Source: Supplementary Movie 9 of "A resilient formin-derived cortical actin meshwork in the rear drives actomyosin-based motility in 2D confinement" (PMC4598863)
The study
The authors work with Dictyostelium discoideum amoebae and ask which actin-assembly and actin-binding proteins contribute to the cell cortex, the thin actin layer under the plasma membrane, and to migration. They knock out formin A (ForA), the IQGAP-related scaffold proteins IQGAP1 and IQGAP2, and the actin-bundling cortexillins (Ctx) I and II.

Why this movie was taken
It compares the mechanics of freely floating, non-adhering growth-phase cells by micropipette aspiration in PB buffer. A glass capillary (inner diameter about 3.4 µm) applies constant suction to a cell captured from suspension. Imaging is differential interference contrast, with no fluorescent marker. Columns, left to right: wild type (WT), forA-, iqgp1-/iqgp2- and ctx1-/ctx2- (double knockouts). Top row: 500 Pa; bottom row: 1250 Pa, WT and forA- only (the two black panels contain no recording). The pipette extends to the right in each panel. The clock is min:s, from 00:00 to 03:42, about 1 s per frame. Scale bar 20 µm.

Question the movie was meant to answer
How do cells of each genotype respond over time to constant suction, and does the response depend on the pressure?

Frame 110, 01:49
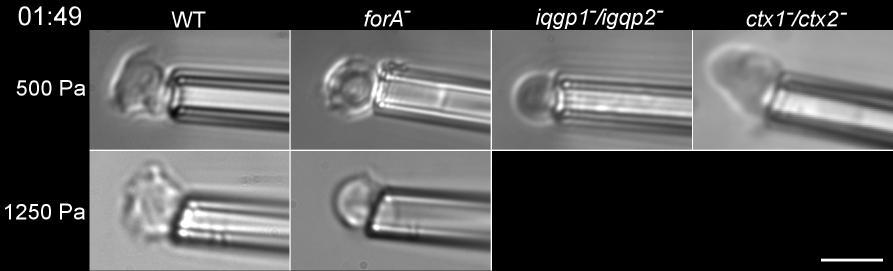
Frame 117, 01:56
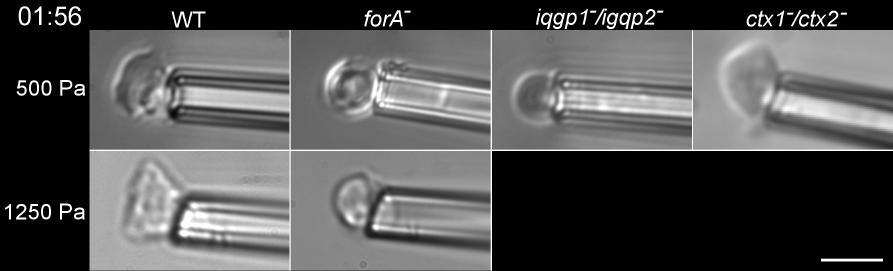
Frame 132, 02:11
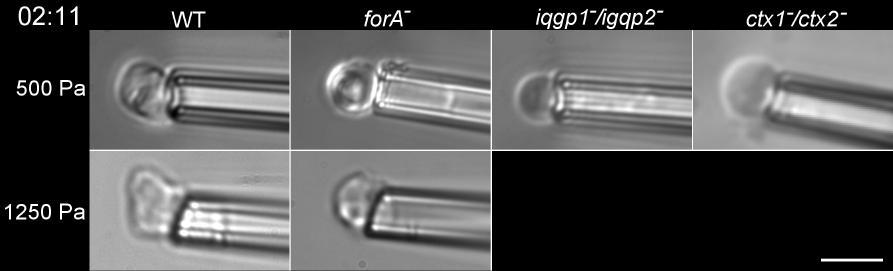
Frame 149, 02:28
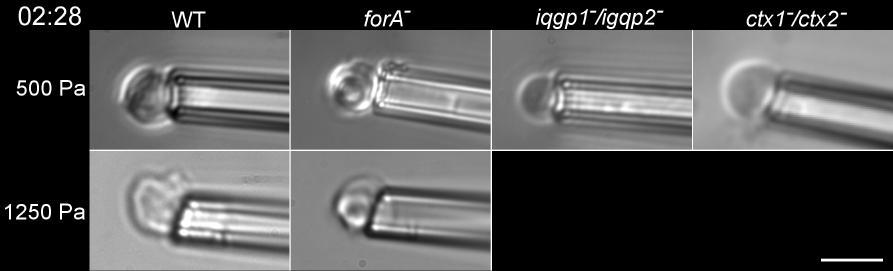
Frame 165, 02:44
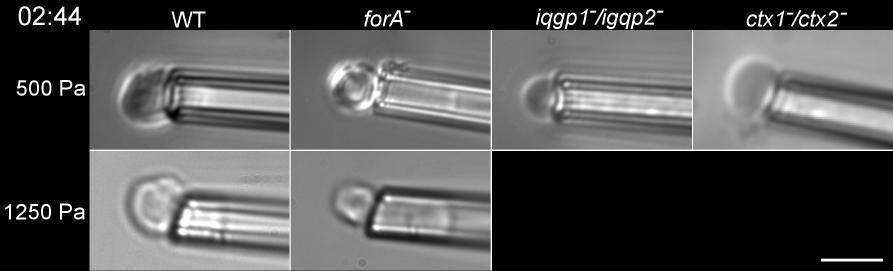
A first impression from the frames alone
A pale cap separates from the granular cytoplasm outside the pipette before the forA- cell fails. Seen: the forA- cell carries a small pale bump near the rim from about 01:27. By 02:06-02:32 a smooth, pale cap lies beside a compact, refractile granular part, while the tongue in the capillary barely moves. The cap collapses as the tongue runs in from about 02:34, and the cell is gone by about 02:47. Inference: membrane may come off the cortex, or the cortex may contract away from the membrane, on the unaspirated side first. Failure would then begin as a cell-wide loss of cortex-membrane organisation rather than as a break at the mouth. A clear cap growing against the suction also implies internal pressure, as in a bleb. Alternatives are a swelling contractile vacuole, a thin lamella, or the cell turning.

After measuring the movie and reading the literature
Pale flap beside compact body before sudden entry
In two of the three sudden entries that followed a steady hold in this movie (one amoeba lacking a formin, one lacking cortexillins), a pale flap first spread over a compacted cell body outside the pipette; the third, in a wild-type cell, came without one, and what the flap is made of is unknown.

The cap itself is real, but two tests came out against claims in my first version, and the decisive one cannot be run: there is no actin or membrane marker, and only one forA- cell at 1250 Pa.

In that cell a clear, smooth region forms beside the upper rim while the granular cytoplasm packs into a bright body. From about 01:27 to 02:19 the tongue in the pipette pulls back by 5.6 pixels and the free side bulges by 6.4. The pipette rim moved by no more than 0.35 pixel and stayed equally sharp. The cap then shrinks for about 13 seconds with almost no entry. Entry begins at 02:34 along one wall of the tongue and fills the bore a second later. So the first reader was wrong that the cap collapses because the tongue runs in. Against my own reading, the same cell lost 15% of its outline area early on without failing, and the link between cap and tongue has the opposite sign before 01:24.

I had also said that the cortexillin mutant made a similar flap without being drawn in. Its tongue shows otherwise. It is held at one position while a pointed flap spreads over a shrinking compact body for over 20 seconds, then runs in from 01:21. In this cell the flap was still fully spread. The wild-type cell at 1250 Pa moved in at about 01:54 with no such flap. The count is therefore two of three sudden entries after a hold. The forA- cell at 500 Pa kept a clear rim without sudden entry, and the IQGAP mutant slid in without a hold.

This partly supports the first reader: in two cells the outside changes before the tongue gives way. It does not show that membrane leaves the cortex, nor that the flap causes failure. Slow growth and pointed corners suit a thin protrusion, and clear zones in Dictyostelium can be full of actin. A bleb is still possible, since forA- cells bleb under agar, and so is turning of the cell.

The source paper reports which cells were aspirated, and plots initial projection lengths at 500 Pa. I found no mention of the flap or its timing there or in the papers opened. What is left as new is a small descriptive pattern in two single cells of different mutants, worth blinded scoring in a larger set.

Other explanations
Membrane off the cortex, as a bleb (the first reader's main idea): about 25%. For: smooth round edge in forA- at frames 141-152, outside change precedes entry in 2 of 3, forA- cells bleb under agar. Against: slow growth, pointed flap in ctx, entry in forA- starts at one edge of the tongue. 'Growth against suction' is weak evidence, as suction acts only at the mouth (inference).
Turning or depth change of the cell: about 20%. For: the core becomes a bright ring and shifts at frames 156-160. Against: rim sharpness is constant, though that tests the pipette, not the cell.
Vacuole or nucleus: about 10%. A round dark centre grows inside the core from about frame 105; the cap has no closed inner border.
A break at the mouth alone: not separable. Movement starts at the tongue, but the outside change comes first.

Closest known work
Nearest: PMC4598863 (source, opened). Same cells and movie, total aspiration, rear blebs in forA-; the free-side flap and its order before entry are what is left.
PMC9037949 (opened, passages): cortex gaps and myosin build-up before blebs in Dictyostelium under agarose; no pipette.
PMC13064307 (opened, passages): F-actin-rich hyaline zone in coronin-null Dictyostelium, so a clear zone need not be a bleb; no suction.
PMC4255193 (opened, passages): membrane-cortex detachment pressure by aspiration in stem cells; detachment in the pipette.
PMC5709380 (opened, passages): blebs of treated K562 cells take about 10-20 s; other cells.
PMC5800805 (opened, passages): pseudopod and bleb rates in Dictyostelium mutants. PMC12699424 (abstract), PMC5532237 and PMC6056535 (opened; passages did not help).

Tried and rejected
Pipette drift or focus jump as the cause of the tongue retreat: rejected. Cap collapse caused by entry: rejected for forA-. Area loss as a specific warning: rejected, frames 18-56. My claim that ctx was a flap without entry: withdrawn. iqgp1-/iqgp2- slides in without a hold or a cap, so it is not counted. Wild type at 1250 Pa at frames 2-9 has a compact body and pale lower wedge as its tongue first enters; left out of the count because it is at capture. Its later steps at about 115, 123 and 138 (by eye) may include display jumps; not resolved. The automatic ctx flap outline failed (constant values), so flap size there is by eye. Illumination changes slightly near frame 76.

